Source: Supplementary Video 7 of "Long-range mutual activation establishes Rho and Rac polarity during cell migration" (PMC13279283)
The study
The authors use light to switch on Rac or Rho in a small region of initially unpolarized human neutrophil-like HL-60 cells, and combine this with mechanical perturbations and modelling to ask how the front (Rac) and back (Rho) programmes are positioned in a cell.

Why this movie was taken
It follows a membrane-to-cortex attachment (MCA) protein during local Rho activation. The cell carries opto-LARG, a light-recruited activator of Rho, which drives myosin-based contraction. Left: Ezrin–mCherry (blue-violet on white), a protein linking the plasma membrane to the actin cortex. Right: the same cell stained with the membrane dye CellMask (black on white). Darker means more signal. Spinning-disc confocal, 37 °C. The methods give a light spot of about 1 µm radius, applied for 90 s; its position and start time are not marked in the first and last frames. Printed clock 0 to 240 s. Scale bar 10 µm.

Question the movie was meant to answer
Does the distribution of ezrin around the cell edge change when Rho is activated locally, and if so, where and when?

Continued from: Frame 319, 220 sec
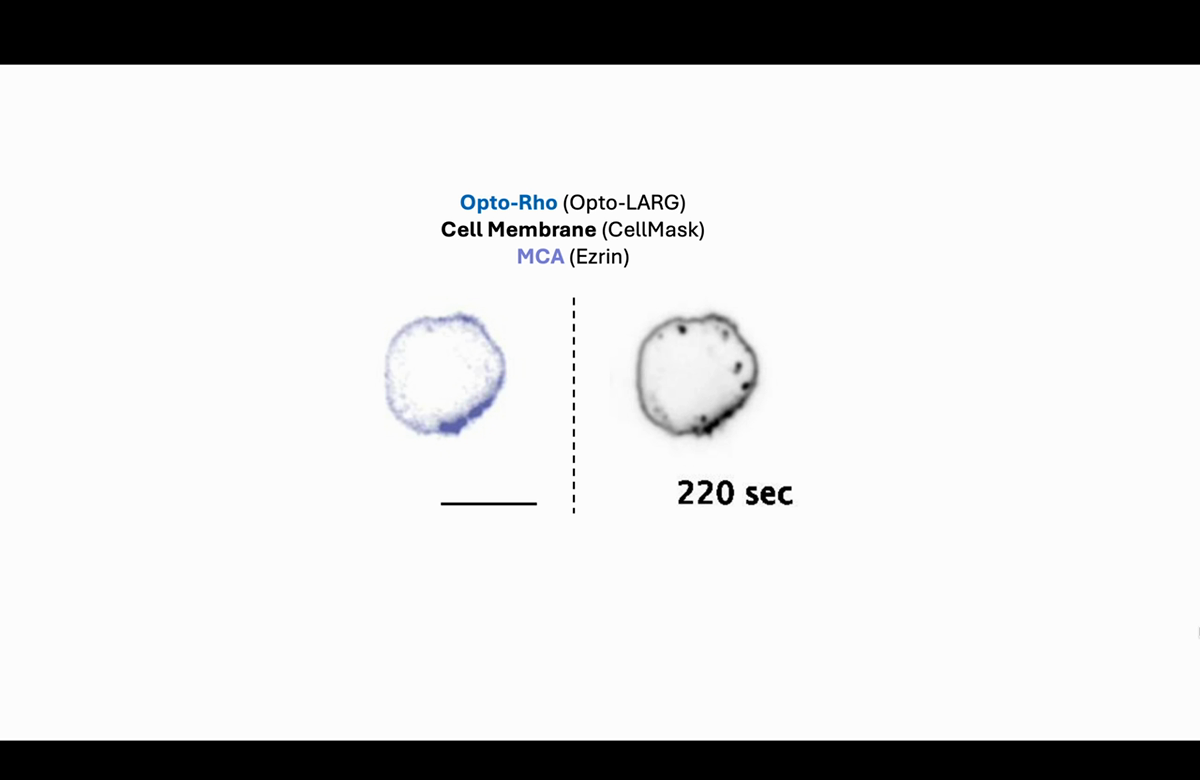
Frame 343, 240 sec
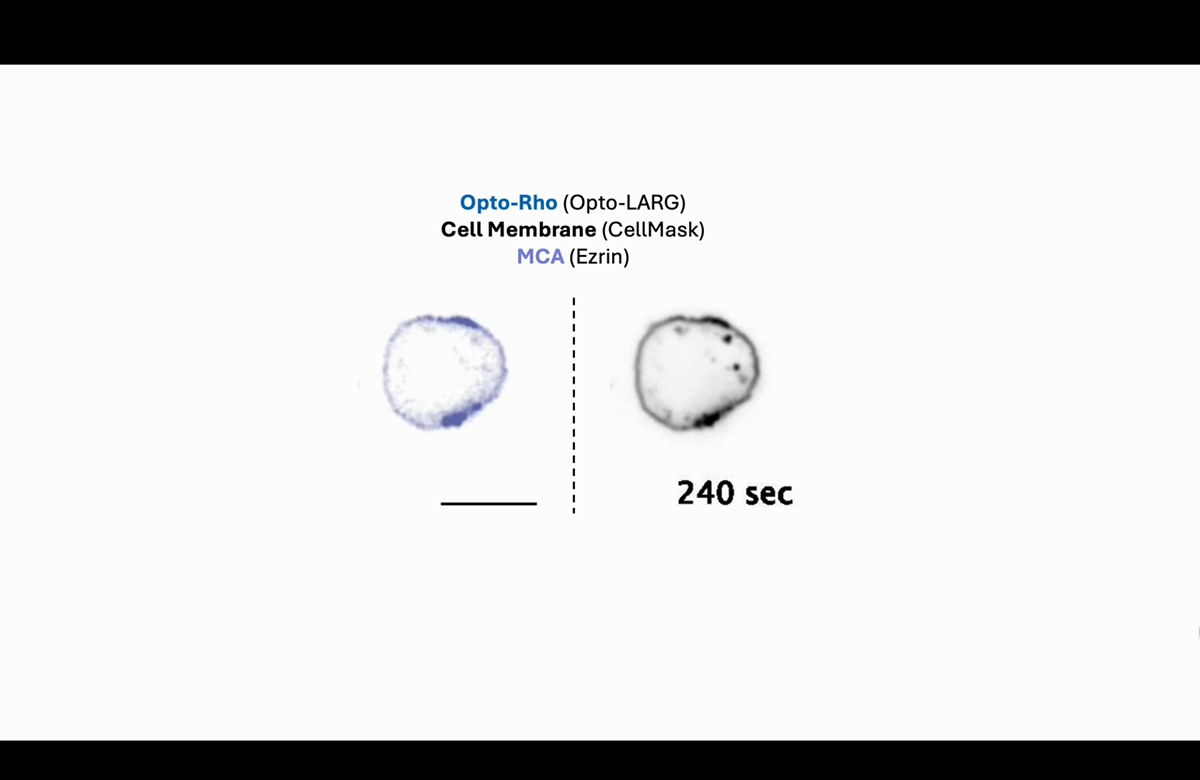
The cell continues losing its Rho-induced asymmetry about 100 s after the light went off, but unevenly: the former front regains ezrin while a dense remnant holds at the former back. There, the ezrin arc shortens from its flank end into one compact clump, still matched by dense CellMask, so gathered membrane and cortex persist. The edge beneath it draws in by a further half micrometre, and the whole section now sits about 1 µm farther from the old target than before the light, a small net shift away from the Rho side unless the stage drifted.

At the front, the last lobe flattens and an ezrin-rich patch appears on its shoulder at 230 s, strengthening by 240 s. CellMask thickens there almost in proportion, so unlike the more even recovery at 220 s, collapsing membrane explains most of this gain. In other cells, RhoA and ROCK activate ezrin in retracting blebs (PMC7817837), which fits, but spontaneous bumps like those before the light could look similar.

Several CellMask spots dim or shift, as mobile vesicles would, though some may leave focus. In this one cell, then, ezrin redistribution accompanies Rho activation and reverses only in part: the bias toward the old target is about half its peak, similar to its strength at 80 s. Causality remains untested here.

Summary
Ezrin tethers the plasma membrane to the actomyosin cortex, while Rho, through ROCK and myosin II, contracts that cortex. At 0 s the neutrophil-like cell was nearly round, with ezrin around its whole edge. Before the light, bumps came and went and ezrin already drifted from the far and lower flanks toward the target side. Opto-LARG recruitment began between 40 and 50 s. By 80 to 90 s ezrin was building up on the Rho side and thinning opposite, most steeply from 80 to 100 s. By 110 s, then 120 s, rounded lobes, probably blebs, swelled from that thinned edge, and by 130 s the cell had an ezrin-poor protruding end and an ezrin-rich back. Contraction probably gathered cortex, folded membrane and ezrin toward the target while pressure pushed out weakly attached membrane. The light was off by 140 s, yet the ezrin asymmetry held until about 180 s while the lobes steadily sank. It then weakened as front ezrin recovered and the back band shortened. By 240 s the cell was nearly round again, about 1 µm farther from the target, with a compact ezrin clump at the former back and a new patch on the former front.

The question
Yes: ezrin redistributes around this cell's edge during local Rho activation. It accumulates on the lit side and thins on the opposite side, visibly by 80 to 90 s and strongly from 110 to 180 s. The bias falls to about half its peak by 240 s, so the reversal is partial: the far edge recovers, the back clump persists. The movie answers where and when for this cell, but why only partly. Part of the shift began before the light, with no sharp break at onset, so the size of the response from 100 s is better evidence than its start. CellMask also thickens at the back, so folded membrane explains part of that gain; depletion opposite is stronger evidence, because ezrin per membrane halves there while CellMask stays continuous. There is no unlit control, no measure of active, phosphorylated ezrin, and only one cell.

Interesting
Ezrin opposite the target thinned before that edge swelled (80 to 100 s, then 110 to 130 s). Weak attachment may choose where pressure forms a bleb. In companion movies of other cells with opto-LARG, a Rac biosensor brightens on the bleb cap within seconds of its appearance, and a low-affinity PIP2 probe fills the blebs. Low ezrin in blebs therefore probably does not reflect missing PIP2, and Rac may join after the membrane lifts. I am fairly confident of the order, less of the cause. Image ezrin and Rac together, and test whether a constitutive membrane–cortex linker or myosin inhibition prevents the lobes.

CellMask spots with little ezrin lay beneath the front from about 150 s and persisted as the lobes shrank. They may be endocytic vesicles removing surplus membrane, but similar spots were there before the light and folds remain possible, so confidence is low. Dynamin inhibition, an endocytic marker and z-stacks would test this.

Ezrin asymmetry outlasted the light by about 40 s at full strength, then decayed unevenly, while the back edge kept drawing inward. This could reflect lingering RhoA activity or slow exchange of ezrin in crumpled cortex. Persistence is clear; its cause is unknown. A RhoA biosensor, ezrin photobleaching recovery and ROCK inhibition at light-off could separate these.

